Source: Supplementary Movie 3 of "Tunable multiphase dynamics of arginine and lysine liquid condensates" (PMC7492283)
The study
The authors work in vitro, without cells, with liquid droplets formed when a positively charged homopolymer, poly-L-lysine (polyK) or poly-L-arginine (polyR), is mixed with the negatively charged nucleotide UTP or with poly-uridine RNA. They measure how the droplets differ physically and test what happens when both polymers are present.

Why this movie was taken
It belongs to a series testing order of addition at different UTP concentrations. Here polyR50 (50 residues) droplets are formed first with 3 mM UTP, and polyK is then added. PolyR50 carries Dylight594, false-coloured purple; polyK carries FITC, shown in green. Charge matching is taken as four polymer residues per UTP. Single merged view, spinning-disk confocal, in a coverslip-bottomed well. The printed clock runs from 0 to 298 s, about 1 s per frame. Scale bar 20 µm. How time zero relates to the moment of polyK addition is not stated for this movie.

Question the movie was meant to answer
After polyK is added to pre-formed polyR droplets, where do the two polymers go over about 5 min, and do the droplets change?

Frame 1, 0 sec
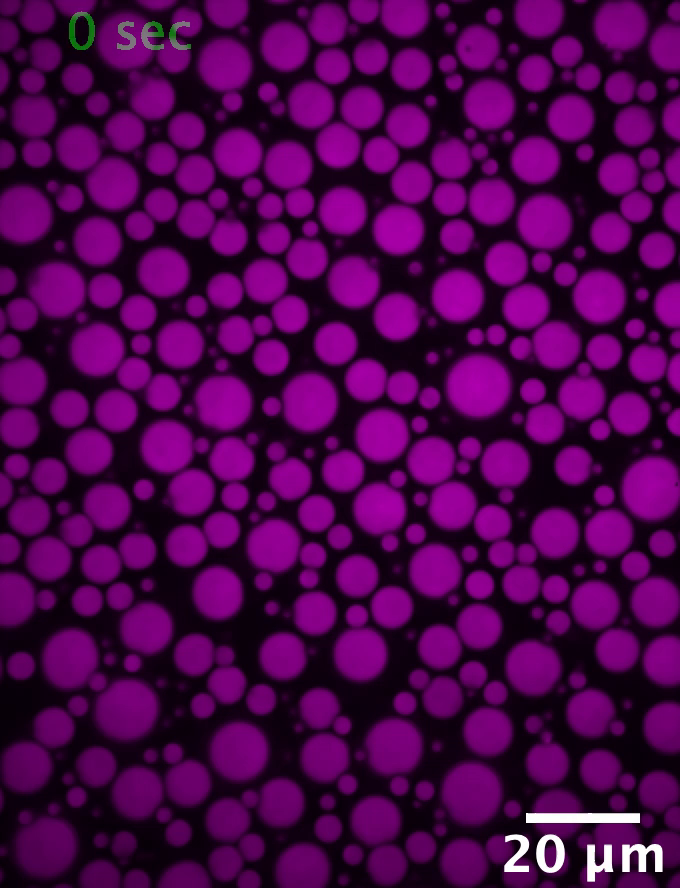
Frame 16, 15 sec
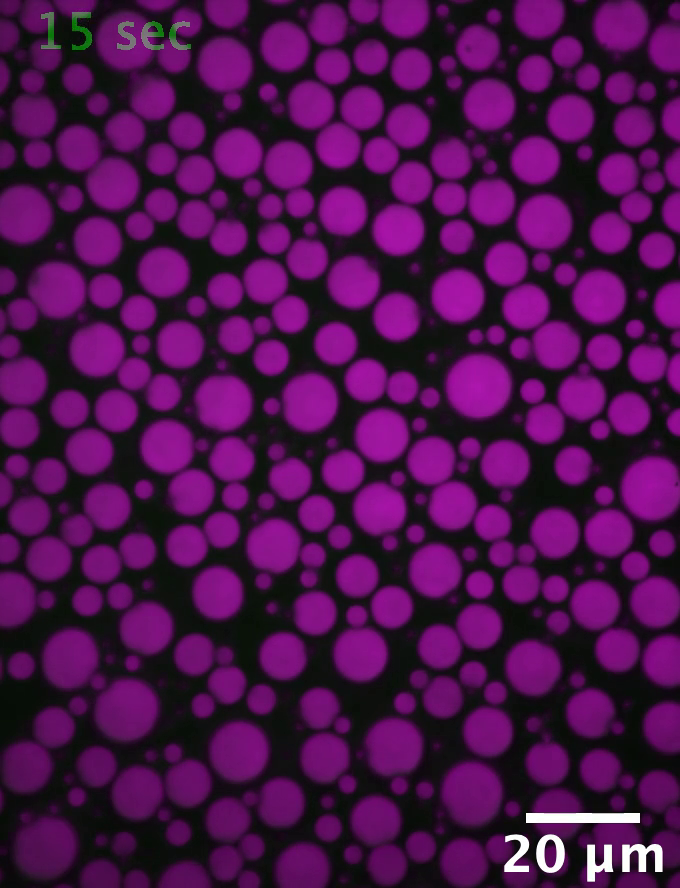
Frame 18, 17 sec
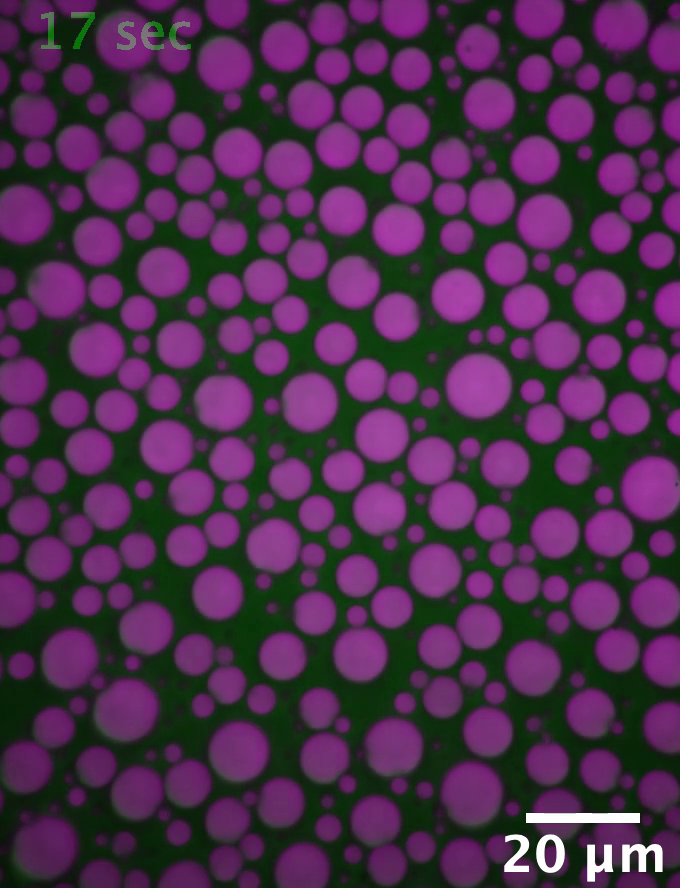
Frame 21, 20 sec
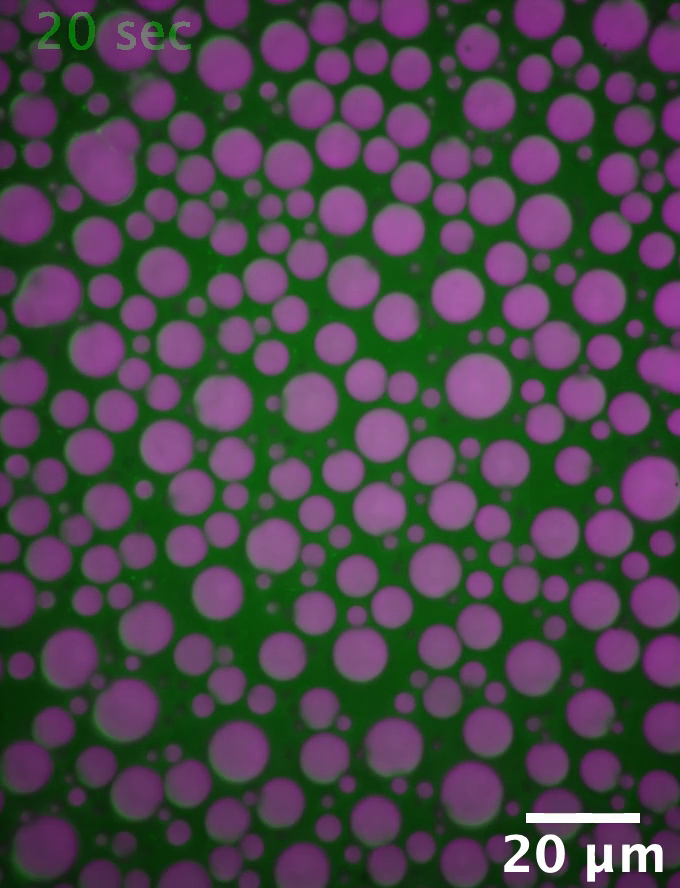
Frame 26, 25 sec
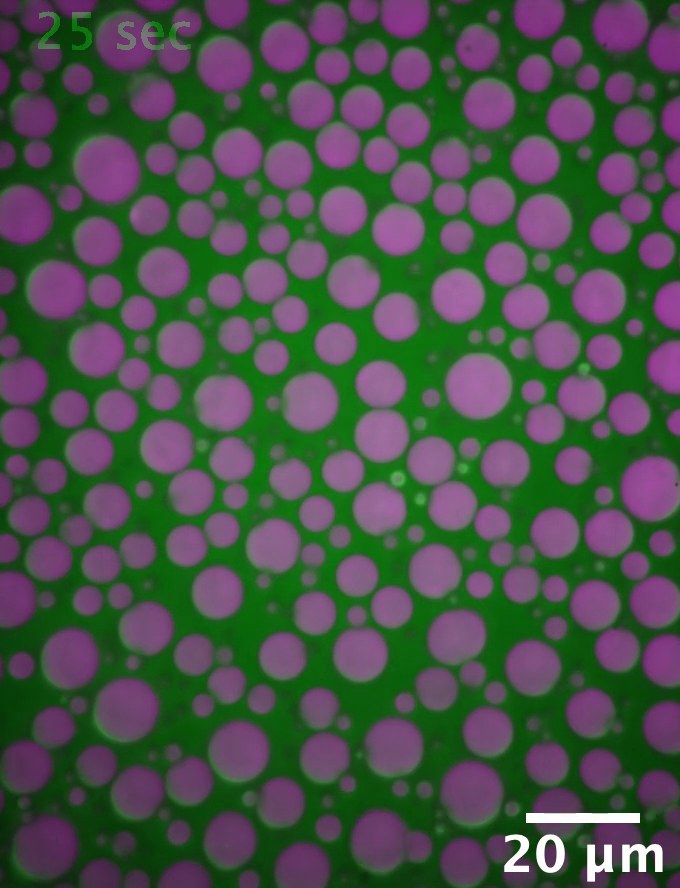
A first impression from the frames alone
The burst of fusion coincides with the polyK shell window and closes before polyK peaks. Seen in frames: droplets that touched without merging for 18 s fuse at about 18-29 s, almost the same interval as the FITC rims (20-28 s). No clearly resolved pair fuses afterwards, although FITC peaks only near 40 s. Fusion therefore does not simply follow polyK concentration. Inference: the surface charge that keeps droplets apart may pass through zero as polyK arrives and then be restored with the opposite sign or by a polyK layer; or the transient polyK/UTP film may act as a wetting bridge. The notes treat fusion and rims separately. Flow during the addition is a strong competing explanation, because it could end at a similar time.

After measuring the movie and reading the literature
Droplets fuse briefly when polylysine arrives
Arginine-polymer droplets that had sat side by side without merging began to merge in a burst of a few seconds as added lysine polymer reached them and briefly coated them; in two of three movies merging then stopped although plenty of lysine polymer remained, and why is not known.

No movie contains a buffer or salt addition and surface charge was not measured, so the cause of what follows is untested. The one available test of a bridge at the contact, whether FITC there marks the pairs that fuse, was negative.

Polyarginine droplets lie packed on the coverslip, many touching, and for 18 frames none merge. Polylysine becomes visible at frame 15-16. All ten clear fusion sites, about eleven mergers, then fall in frames 19-25; one small neighbour follows by frame 28. About 41 close pairs per frame remain in frames 29-60 without a fusion. Because the detector can miss fusions, I viewed its eleven later unpaired signals; none is a fusion. The first reader's observation is right.

The link to the shell holds for the field as a whole. FITC at droplet edges peaks at frames 22-24 and is gone by 26-27, long before bulk FITC peaks near 41. At 4 mM UTP edges peak at 32-34, and seven of twelve sites fuse in frames 30-38. At 1.5 mM edges peak at 14-15, and four of four sites fuse in frames 14-18. So in three of three comparable movies, 21 of 26 sites fuse during the transient edge signal, whenever it comes.

Two results limit this. At 4 mM five sites fuse at frames 50-78, after the edges fade, so closure is not general. At 15 mM one likely fusion occurs well before any FITC, so droplets can rarely merge unaided.

Flow is weakened, not excluded. Settled droplets hardly move during the burst, and earlier disturbances, including a jump of the field at 1.5 mM, brought no fusion that I found. Vertical forces cannot be seen.

A bulk passage of charge through zero fits badly. The paper's charge ratios for equal polymers run from polymer excess at 1.5 mM through balance at 3 mM to UTP excess at 4 mM, yet each movie shows the burst. A brief local neutralisation, a polyK/UTP film or a passing salt gradient remain possible.

The paper says of this addition that "initially no change is observed". Its only figure for this order shows 1 h and 24 h; Figs 4-6 and Supplementary Fig. 6 show other experiments. That an added ion can neutralise and invert coacervate surface charge is known (PMC11053090). What is left as new is the seconds-long burst on arrival of a second polycation, a repeatable observation with an open cause. A matched buffer and salt addition would decide most of it.

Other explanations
1. FLOW OR MIXING FORCES, about 18%. For: polyK is carried in by liquid movement; no buffer control. Against: drift at most 0.03 px/frame during the main burst and fusing pairs approach no faster (p=0.94 main, 0.44 at 4 mM). The disturbance in the main movie and the 7.8 px jump at 1.5 mM gave no fusion found. Vertical pressing or shear above the droplets is unseen.

2. DILUTION, SALT OR OSMOTIC STEP in the stock, about 15%. For: it arrives with FITC and would act at every UTP level. Against: a lasting step should not close again, but a passing gradient could. Not testable.

3. USING UP THE FUSIBLE PAIRS as the reason for closure, about 15%. For: only pairs already touching fused, and the most fusible may go first. Against: about 41 close pairs per frame remain in frames 29-60 with 0 fusions.

4. POLYK LAYER RESTORING THE BARRIER (first reader). Untested; rims have faded by frames 26-27 and 4 mM droplets fuse after that.

5. DETECTION OR FOCUS ARTEFACT, under 2%. Necks and shape relaxation are plain.
Percentages overlap where causes could act together.

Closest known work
Nearest opened: PMC11053090 (passages). Microelectrophoresis of polyK/polyD coacervates; added ATP brings surface charge near zero and then inverts it, and the paper links surface properties to stability against coalescence. Same: an added charged species can carry a coacervate surface through zero. Differs: anion added, and no timed fusion window in the passages read.

PMC7492283 (source, passages read): same movies, burst not mentioned.

Abstracts only: PMC12548355 (net charge suppressing coarsening, theory), PMC11788481 (simulated barriers to condensate coalescence); PMC9306657 (coacervate membranes under non-neutral charge).

Left as new: a seconds-long fusion burst in touching polyR/UTP droplets as a second polycation arrives, at three UTP levels. Five searches found no such report; they match titles and abstracts only.

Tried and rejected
Volume-based fusion detector: many false hits and missed large-motion fusions. Paired gain/loss detector: missed 3 of 7 burst sites at 4 mM, so unpaired late hits in the main movie were viewed by eye. Unregistered run on the 1.5 mM movie was swamped by stage jumps; the registered run found 3 of its 4 sites, and its margins were masked, so edge fusions during the jump could be missed. Contact FITC and approach speed did not separate fusing pairs; only 7 of 10 and 5 of 7 were matched. Exposure at 1.5 mM is thin: 63 close pair-frames in frames 7-13, 45 in 14-18. The pre-FITC event at 15 mM, left unchecked in my first draft, is a likely spontaneous fusion. One run gave no output.

